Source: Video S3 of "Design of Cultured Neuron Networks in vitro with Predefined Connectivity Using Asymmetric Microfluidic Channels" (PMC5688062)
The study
The authors plate primary hippocampal neurons from embryonic (E18) mice in two chambers, called Source and Target, of a PDMS microfluidic chip. The chambers are joined by microchannels made of repeated asymmetric segments (triangle, zig-zag or spine shapes). They film neurite growth in the channels and test how segment shape and size affect its direction.

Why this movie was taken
It is one of a set of example time-lapses of different channel shapes, here a channel of triangular segments joined by narrow bottlenecks. Imaging is phase contrast with a 20x objective and no fluorescent marker; no drug treatment is described. The Source chamber should be at the left edge and the Target chamber at the right, as in the paper's figure; the frames carry no labels. Bright outlines are the channel walls. Channels are about 600 µm long. Images were acquired every 20 min, starting 24 h after plating, within a 10-day observation; the exact start and end of this clip, and whether every image is included, are not stated.

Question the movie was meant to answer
How do neurites from each chamber enter and move through the triangular segments and bottlenecks, and how far do they get?

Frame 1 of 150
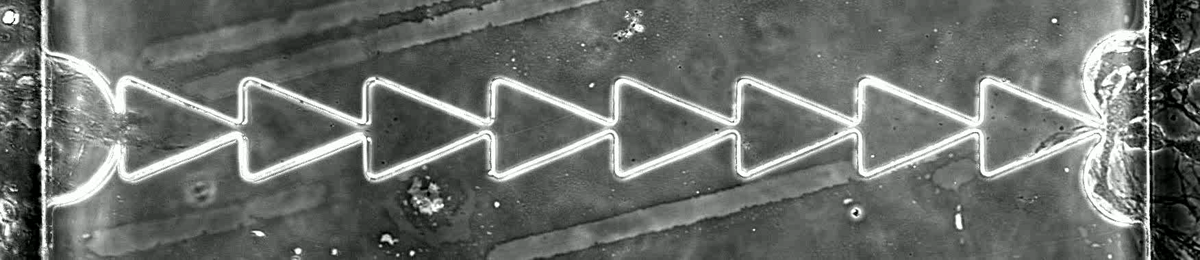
Embryonic hippocampal neurons in the two chambers are sending neurites toward each other through a channel too narrow for easy passage of cell bodies. Each neurite is led by a growth cone, where actin-driven protrusion and adhesion to the substrate pull the tip forward while microtubules consolidate the shaft behind it. Growing neurites tend to follow walls because their stiff shafts resist sharp bends, and the triangles exploit this. Coming from Source, a growth cone meets converging walls that should funnel it to the next bottleneck; coming from Target, it emerges from an apex into a widening space ending in a back wall and two corners, where it could be trapped or turned back. The film tests whether this asymmetry biases growth.

Both populations have already reached the channel. Fine processes fan through the Source entrance and seem to extend into the first triangle. On the Target side, granular, spread cell material, possibly including glia, and neurites crowd the rounded entrance, and a few dark processes have passed the apex into the last triangle. The thick, branching strands in the Target chamber suggest an established network. The middle triangles look essentially empty, apart from perhaps a very faint thread, so most of the contest lies ahead.

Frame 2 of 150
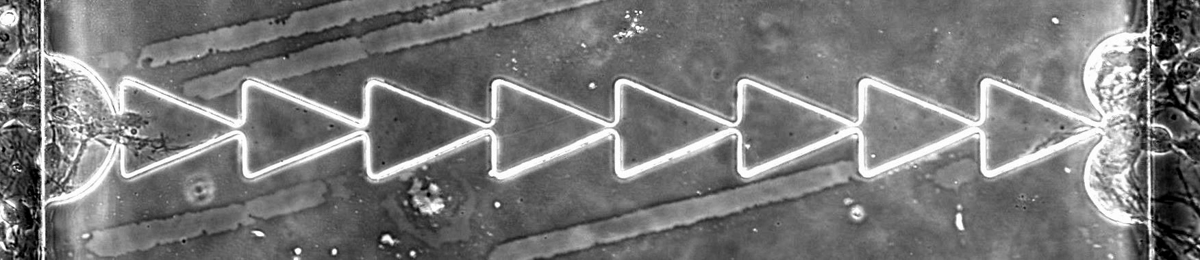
The leading Source neurite is already pressed against the funnel wall of the first triangle. Sharper focus accounts for most of the change here, since the blurred dark tracks seen before lie in nearly the same places. What had looked like a diffuse fan now resolves into a branched tangle of processes and granular material just inside the entrance. The longest process leaves it and meets one slanted wall about 60% of the way to the bottleneck. A small refractile spur sits on the same wall farther on, about three quarters of the way. It is probably the growth cone, with the shaft between hidden in the bright halo of the wall. If so, the neurite has turned to follow the wall toward the apex, as the funnel design requires. In other channels axons also tend to follow edges and avoid sharp turns (PMC11497309). The short side branches could be exploratory, but a still view cannot show whether they are extending or retracting.

On the Target side, the processes inside the last triangle look fainter. With the focus changed, this does not establish retraction. Neither population has clearly entered the middle triangles.

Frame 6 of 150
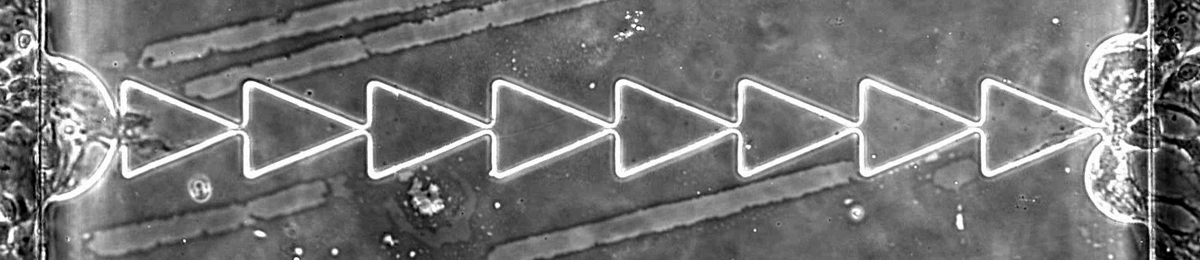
The leading Source neurite is creeping along the slanted wall toward the first bottleneck. The refractile spur on that wall, probably its growth cone, moves forward by roughly 5 µm over the first hour, then is lost in the bright halo close to the apex. This is slow but steady wall following, with the shaft held against the wall while protrusion at the tip outpaces withdrawal. The visible dark shaft still seems to end farther back, where it enters the halo, so it underestimates how far the neurite has reached.

Behind it, the cell material at the Source entrance is remodelling. Rounded, refractile bodies there shift and change outline between images, and one now sits closer to the first opening. These could be loosely attached neurons, migrating glia or dying cells; phase contrast alone cannot separate them. The tangle beyond the opening changes texture but does not fill more of the triangle.

On the Target side, the processes in the last triangle persist, which argues against the retraction left open earlier. They run from the apex close beside one slanted wall, a path that, if continued, would lead into a back corner rather than the next bottleneck.

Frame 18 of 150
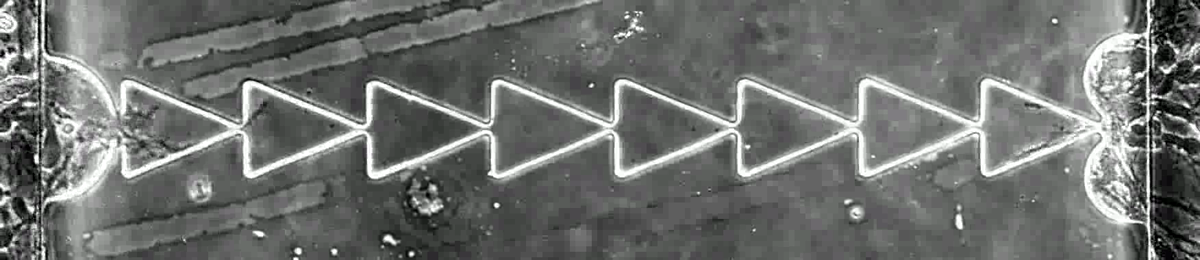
Source neurites have crossed the first bottleneck, the first clear passage between segments in this movie. A short dark process appears at its exit in the first image of the interval, lengthens to about 20 µm over the next two hours (roughly 10 µm/h), then forks at its tip and makes no further net gain. Its growth cone is probably sampling the wider space, with branches extending and withdrawing in turn. It points obliquely toward one slanted wall. That angle fits a neurite that followed the opposite slanted wall of the first triangle and kept its heading on leaving the apex, as a stiff shaft tends to do.

Behind it, the Source tangle remains dense, while the round body in the entrance stays put. In the last triangle, the Target processes beside one wall darken, and a new one appears near the other slanted wall. Growth from the Target apex is therefore hugging both walls, each leading to a back corner, and none visibly passes the back opening.

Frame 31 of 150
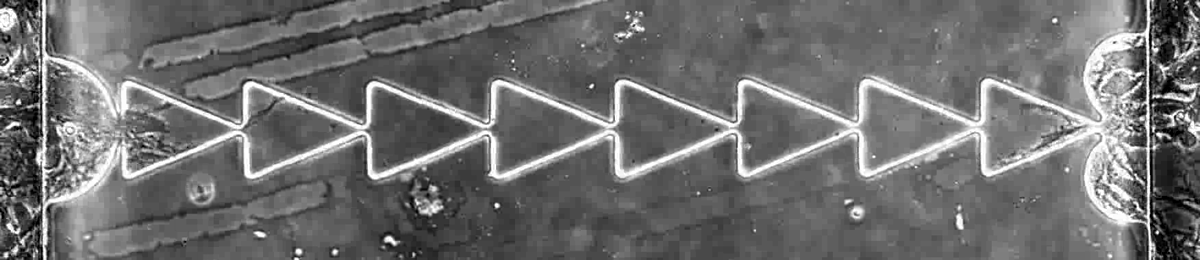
The leading Source neurite has held its ground beyond the first bottleneck and extended slightly, now reaching the slanted wall of the second triangle. It first touches the wall early in the interval, then shortens and lengthens again by a few micrometres. It has kept its oblique heading, consistent with a shaft too stiff to turn sharply. The growth cone has yet to show the next step, turning along that wall toward the apex, so it is probably pausing at the contact. Behind it, the Source tangle in the first triangle becomes denser and more strand-like, probably as more neurites enter or bundle along earlier ones.

In the last triangle, Target growth is consolidating along both slanted walls. The processes on one side become a thicker, darker strand aimed at a back corner, as the trap design predicts. The fainter process on the opposite side persists and by the end can be followed back toward the apex along its wall, so the two outline a V. No Target neurite visibly passes the back opening, and the middle triangles still look empty.

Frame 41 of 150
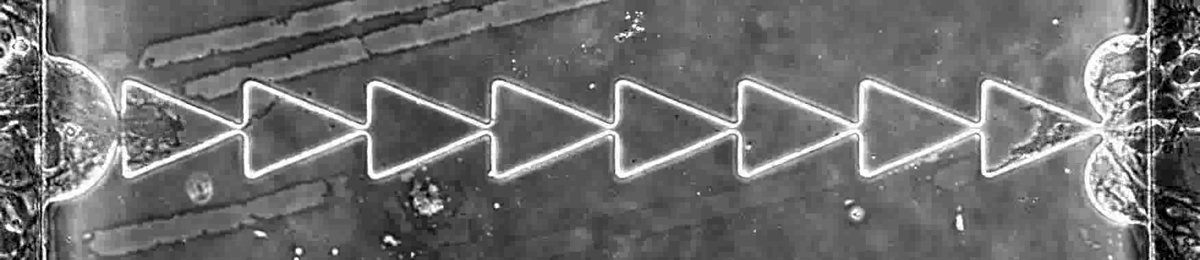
Target growth in the last triangle changes from separate processes to a sheet. The space between the strands along the two slanted walls fills with granular material, starting at the apex. By the end a web joins them, with a concave front and a tail still running into the same back corner. A curved edge slung between two attachment points is typical of a flattened cell under tension, so this is probably a spreading glial cell, though closely packed neurites remain possible. It does not pass the back opening. In the entrance behind, straighter strands converge on the bottleneck and cell bodies just behind shift. This could be neurites bundling or cells being drawn toward the channel.

On the Source side, the tangle gives way to a broad patch whose ragged front creeps from about a third to about halfway across the first triangle, while the single process that had led it along the wall is lost from view. Such a front suggests a spreading glial cell or overlapping growth cones. The leading neurite persists beyond the bottleneck, its visible length only slightly shorter, so its wall contact has not become a guided turn.

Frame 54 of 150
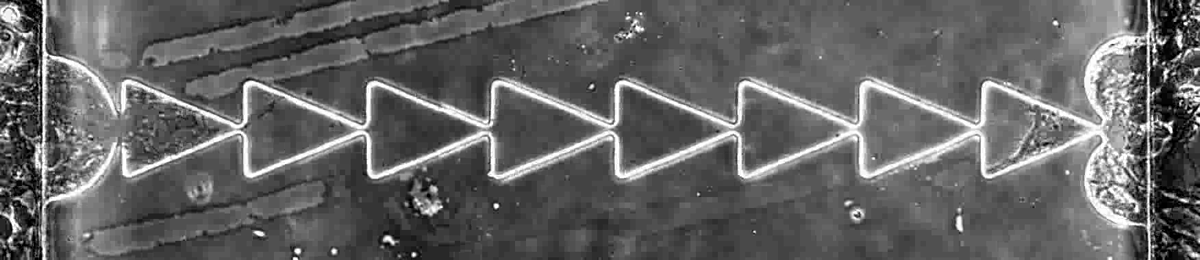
The Source population is filling the first triangle while its leading neurite probes the wall of the second. The ragged patch spreads from about halfway across to close to the bottleneck, most of the area being gained in the first half of this interval. Such a broad advance fits a flattened glial cell or many overlapping neurites better than one growth cone.

Beyond the bottleneck, the leading neurite reaches its slanted wall again. Its tip then bends into a small hook at the wall and holds it for about two hours, curving back toward the rear corner rather than along the wall to the apex. The hook is gone by the softer last image, where the shaft again points straight at the wall, so this was probably exploratory turning, not committed steering.

The Target sheet in the last triangle holds its position. Its concave front still bridges the two slanted walls, with a tail into the same back corner, and spiky protrusions appear along the edge without reaching the back opening. A stable curved edge suggests that protrusion is balanced by tension between the attachments. The round body at the Source entrance vanishes only in the last, softer image, so its departure is unproven.

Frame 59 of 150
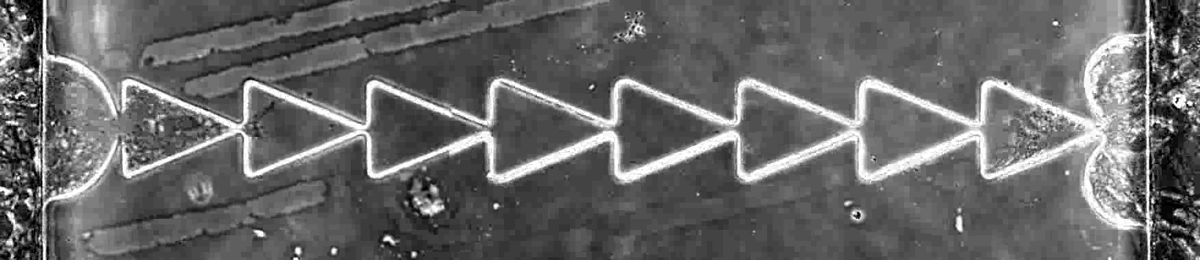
The Target sheet in the last triangle breaks out of its concave shape and spreads. The curved edge and corner tail hold for the first hour, then within one image interval the front becomes a fan with fine spiky protrusions, and the covered share of the triangle rises by about a quarter. Brighter walls show that focus also shifted, but this alone would not explain the new outline. A flattened cell releasing old attachments and pushing out a new lamella would do this; a burst of branching neurites is less likely. The front approaches the back wall and one corner without visibly passing the opening.

On the Source side, a second process enters the second triangle. A compact dark body appears at the exit of the first bottleneck in the later images, below the original neurite, which keeps its oblique path to the wall with little change in length. The newcomer is probably a follower growth cone that came through behind the patch in the first triangle, although a side branch of the first neurite is possible. Neither yet steers toward the apex.

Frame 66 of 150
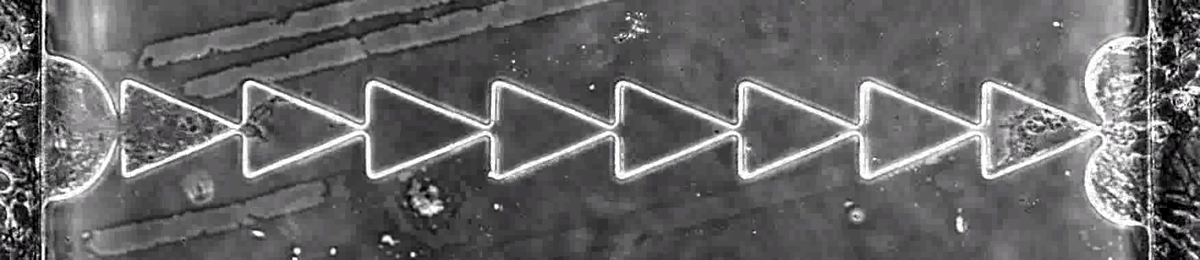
Source growth is gathering in the second triangle without yet advancing beyond it. The second process near the first bottleneck sends a short branch toward the opposite side, while the original one again spans to the slanted wall, now thicker and multi-stranded. More neurites have probably arrived along the same route, but none shows a clear turn toward the apex.

Behind them, in the first triangle, a large rounded body with a bright rim stands out near the bottleneck and persists for over an hour. It then shrinks to a smaller granular ring that is still there at the end. At first about 15 by 11 µm, it is much larger than a neurite tip, so it is probably a cell that briefly rounded up; a vacuole or a folded cell edge is also possible. This favours the spreading-cell explanation for the patch, though neurites may lie within it.

In the last triangle, Target material covers more of the floor and becomes more organised. Dark granules gather around an oval region behind a thinner, spiky margin that reaches toward the back wall. Granules around a clear centre with a flat rim resemble a spread cell, perhaps glial, with its nucleus. Nothing visibly passes the opening.

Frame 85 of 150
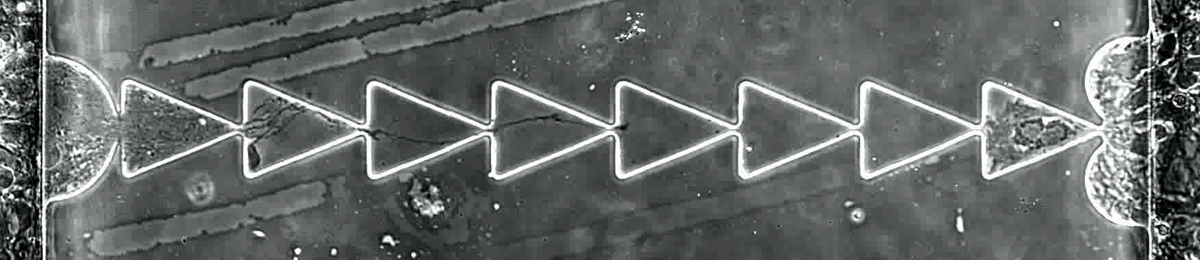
A Source neurite has broken out of its long stall and crossed three more bottlenecks, with its tip now just inside the fifth triangle. In the second triangle, a process runs along the slanted wall to the apex, the guided turn missing until now, though it may be a new branch rather than the original tip. In the third, it meets one slanted wall, follows it out and emerges obliquely toward the opposite wall of the fourth. There its growth cone turns toward the exit while still some 8 µm from the wall, perhaps as filopodia touch it. Wall following and oblique crossing alternate, which supports stiff-shaft guidance with active steering at the tip. If every image is included, it grows at roughly 30 µm/h, plausible for an axon whose microtubules keep extending behind an adherent growth cone.

Another Source branch turns back into a rear corner of the second triangle and ends in a dark swelling, so corners can catch forward-growing neurites too.

Target material spreads to the back wall of the last triangle. Two granule-ringed ovals, each 10-15 µm across, lie behind its margin and look like nuclei of flattened cells, probably glial. Whole cells have therefore probably squeezed in, yet nothing visibly passes the opening.

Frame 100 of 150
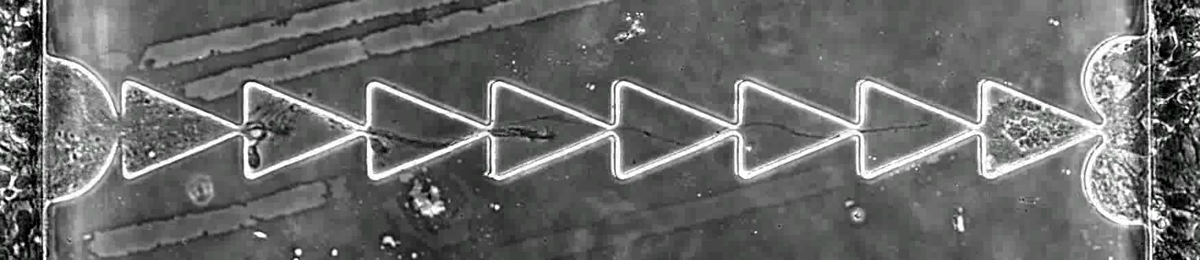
The leading Source neurite crosses two more bottlenecks and reaches the far part of the seventh triangle, one segment short of the Target-filled one. If every image is included, it averages about 35-40 µm/h until it meets a slanted wall near the seventh apex; then the visible tip gains nothing more, so its growth cone may be pausing or hidden against the wall. In the sixth triangle it curves back toward the exit more than 10 µm from any wall, so not every turn is a wall deflection.

A thicker, darker process follows along the pioneer's path through the third triangle and ends bluntly beside it in the fourth, probably one or more follower neurites. At the rear of the third, another branch hooks back and stays there. In the second, the turned-back branch keeps its swelling, and a bright oval opens among the neurites at the bottleneck exit, either an enclosed gap or a small cell.

Target material now covers the whole last triangle, its ovals dissolving into a bright granular mesh. Midway, a thin extension passes through the back opening and a few micrometres into the seventh apex, before the pioneer has entered that triangle. So the trap leaks slightly, probably to a cell's lamella or filopodia.

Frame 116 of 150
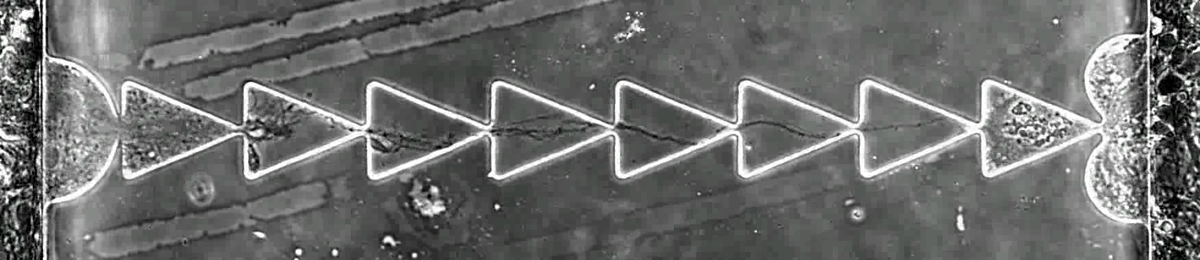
The pioneer Source neurite has met Target-side material near the end of the seventh triangle, while followers thicken its route. The pioneer's visible shaft runs to the slanted wall short of the apex and fades there. Ahead of it, the apex fills with a small, faintly textured wedge continuous with the back opening, reaching about 15 µm in. It began as an extension from the Target side, but once the pioneer arrives its own growth cone may add to it, so contact, entry or a stop cannot be told apart.

The dark process that ended bluntly in the fourth triangle reaches its apex, crosses the fifth directly on top of the pioneer and spans most of the sixth, roughly 30 µm/h on average if every image is included. This favours followers using axon-axon adhesion as well as wall guidance. Several strands now lie behind it in the fourth triangle, and more dark strands extend in the third, so recruitment seems to continue. The hooked branch at the rear of the third and the swelling in the second triangle's rear corner both remain.

In the last triangle, Target material stays spread to every wall, with bright granules and rounded outlines crowding its centre, perhaps vesicles or vacuoles in flattened cells.

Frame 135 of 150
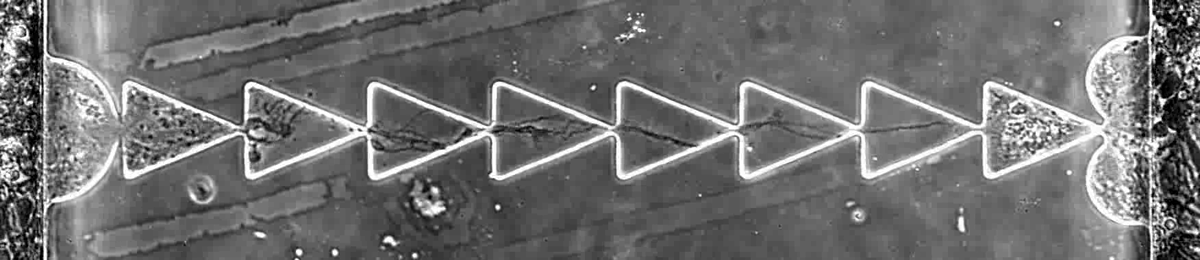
The Source pathway is maturing from a single pioneer into a multi-stranded tract, with no visible collapse near the Target-filled triangle. The dark process in the third triangle extends to its apex, and a rounded outline appears there, then straightens into the darker strands. This could be a bowed shaft pulled taut, or a large growth cone or small cell squeezing into the bottleneck. Strands diverge and rejoin in the fourth triangle. In the sixth, a second strand splits from the pioneer's curve and runs straighter to the apex, and a side branch sprouts beside it. The seventh-triangle shaft darkens early, suggesting that a follower has reached it.

In the second triangle, the captured branch's dark swelling shrinks but persists, while the bright oval beside it enlarges. At the Source entrance, a granular oval cell outline appears near the first opening and stays, so cells as well as neurites are crowding the channel mouth.

Target material keeps covering the last triangle, and the textured wedge it started in the seventh apex creeps farther back toward Source, to nearly 20 µm, around the pioneer's end. Advance against the funnel is slow, but here it is not zero, and the wedge may now mix Target and Source processes.

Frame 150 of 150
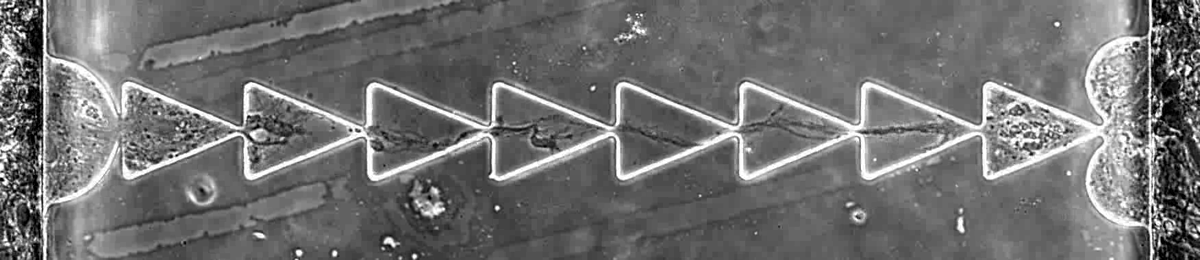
Growth now runs both ways through the seventh triangle as the movie ends. A thin process creeps out of the apex wedge along one slanted wall, frees its tip and curves back toward Source. It briefly touches the Source shaft to form a loop, then shortens. Meanwhile the shaft thickens first at its apex end, and the thickening spreads back toward Source at roughly 10-15 µm/h. A dark tip also enters from the Source side and runs forward along the shaft. The forward tip is probably another follower. The backward growth could be Target neurites using the Source axon as a track, or Source branches turning back at the Target cells; without labels these cannot be separated.

Not every neurite is funnelled. In the fourth triangle, a branch leaves the tract early in the interval, curls into a hook and persists with a dark, irregular end, well short of the apex. This could be a wandering growth cone or a slack shaft buckling. The side branch in the sixth lengthens toward a wall. In the second, an almond-shaped outline closes around the bright oval, and the swelling in the rear corner thins.

Source growth crosses seven segments, while backward growth gains less than one. That supports the intended bias, but as a partial barrier rather than a complete one.

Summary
Hippocampal growth cones pull neurites forward by actin-driven protrusion and adhesion, while microtubules stiffen the shafts behind them. Converging walls should steer these shafts from Source through successive bottlenecks, whereas Target neurites emerge facing a back wall and corners. Times assume every 20-min image is included, counted from frame 1. Both populations occupied the channel ends at the start. A Source neurite followed a funnel wall, crossed the first bottleneck by 2 h (frame 7) and met the next wall by about 7 h (frame 21). It then made little net progress until about 22 h (frame 66), while a ragged, probably cell-containing patch filled the first triangle. By 28 h (frame 85) a Source process had reached the fifth triangle, and by 33 h (frame 100) the far part of the seventh, at roughly 30-40 µm/h. Followers then thickened the route into a branched tract by 50 h (frame 150). Target processes along both walls were bridged by a sheet (frame 41), which broke into a spreading front at 19 h (frame 58), covered the last triangle by about 30 h and stayed spread. From about 30 h (frames 89-91) a thin extension passed its back opening, and a textured wedge slowly grew in the seventh apex. After 46 h (frame 140) thin and thick processes grew back from there toward Source.

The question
The movie answers this partly. Source neurites pass each bottleneck by growing along converging walls or crossing obliquely between them (frames 2-7 and 70-100), though some turns happen well clear of any wall (frame 94). They traverse seven segments. Target processes run along slanted walls toward back corners (frames 18-41), then spreading material fills the last segment and leaks less than one segment farther (frames 90-150). This supports Source-to-Target bias, but not complete blockage. Funnelling is imperfect, since Source branches also stall, hook or lodge in rear corners (frames 54, 85, 100 and 150). One channel without a symmetric control cannot separate geometry from differences between populations or obstruction by cells. The mixed material at the seventh apex leaves the origin of the late backward growth, and any synaptic or adhesive contact, unproven.

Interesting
First, Source growth switched from a stall of about 15 h to a fast run. A neurite may have matured into a fast-growing axon, or a new one may have overtaken the stalled one; a second process did enter the second triangle shortly before the run (frame 58). I am confident of the change in pace, not its cause. Sparse membrane labelling with live axon initial segment labelling would distinguish these.

Second, the Target material behaves like flattened cells: a concave edge slung between walls, then a spreading lamella with nucleus-like ovals (frames 74-92). It is probably glial, and could block Target neurites or alter Source arrival. In other devices astrocytes spread through mazes that stop axons (PMC13172567). Identity is uncertain, and any blocking is a guess. GFAP and tubulin staining, plus glia-depleted cultures, would test both.

Third, thick processes advance along the pioneer's route, and late thickening also spreads backward along it from the Target end. Axon-axon adhesion may therefore add to wall guidance, so that one successful axon recruits followers but could also give opposing growth a track that bypasses the traps. I am confident that the tract thickens and of both directions, less so of who grows backward. Labelling the two populations in different colours, severing the pioneer by laser before followers arrive, or blocking L1 or NCAM would test this.

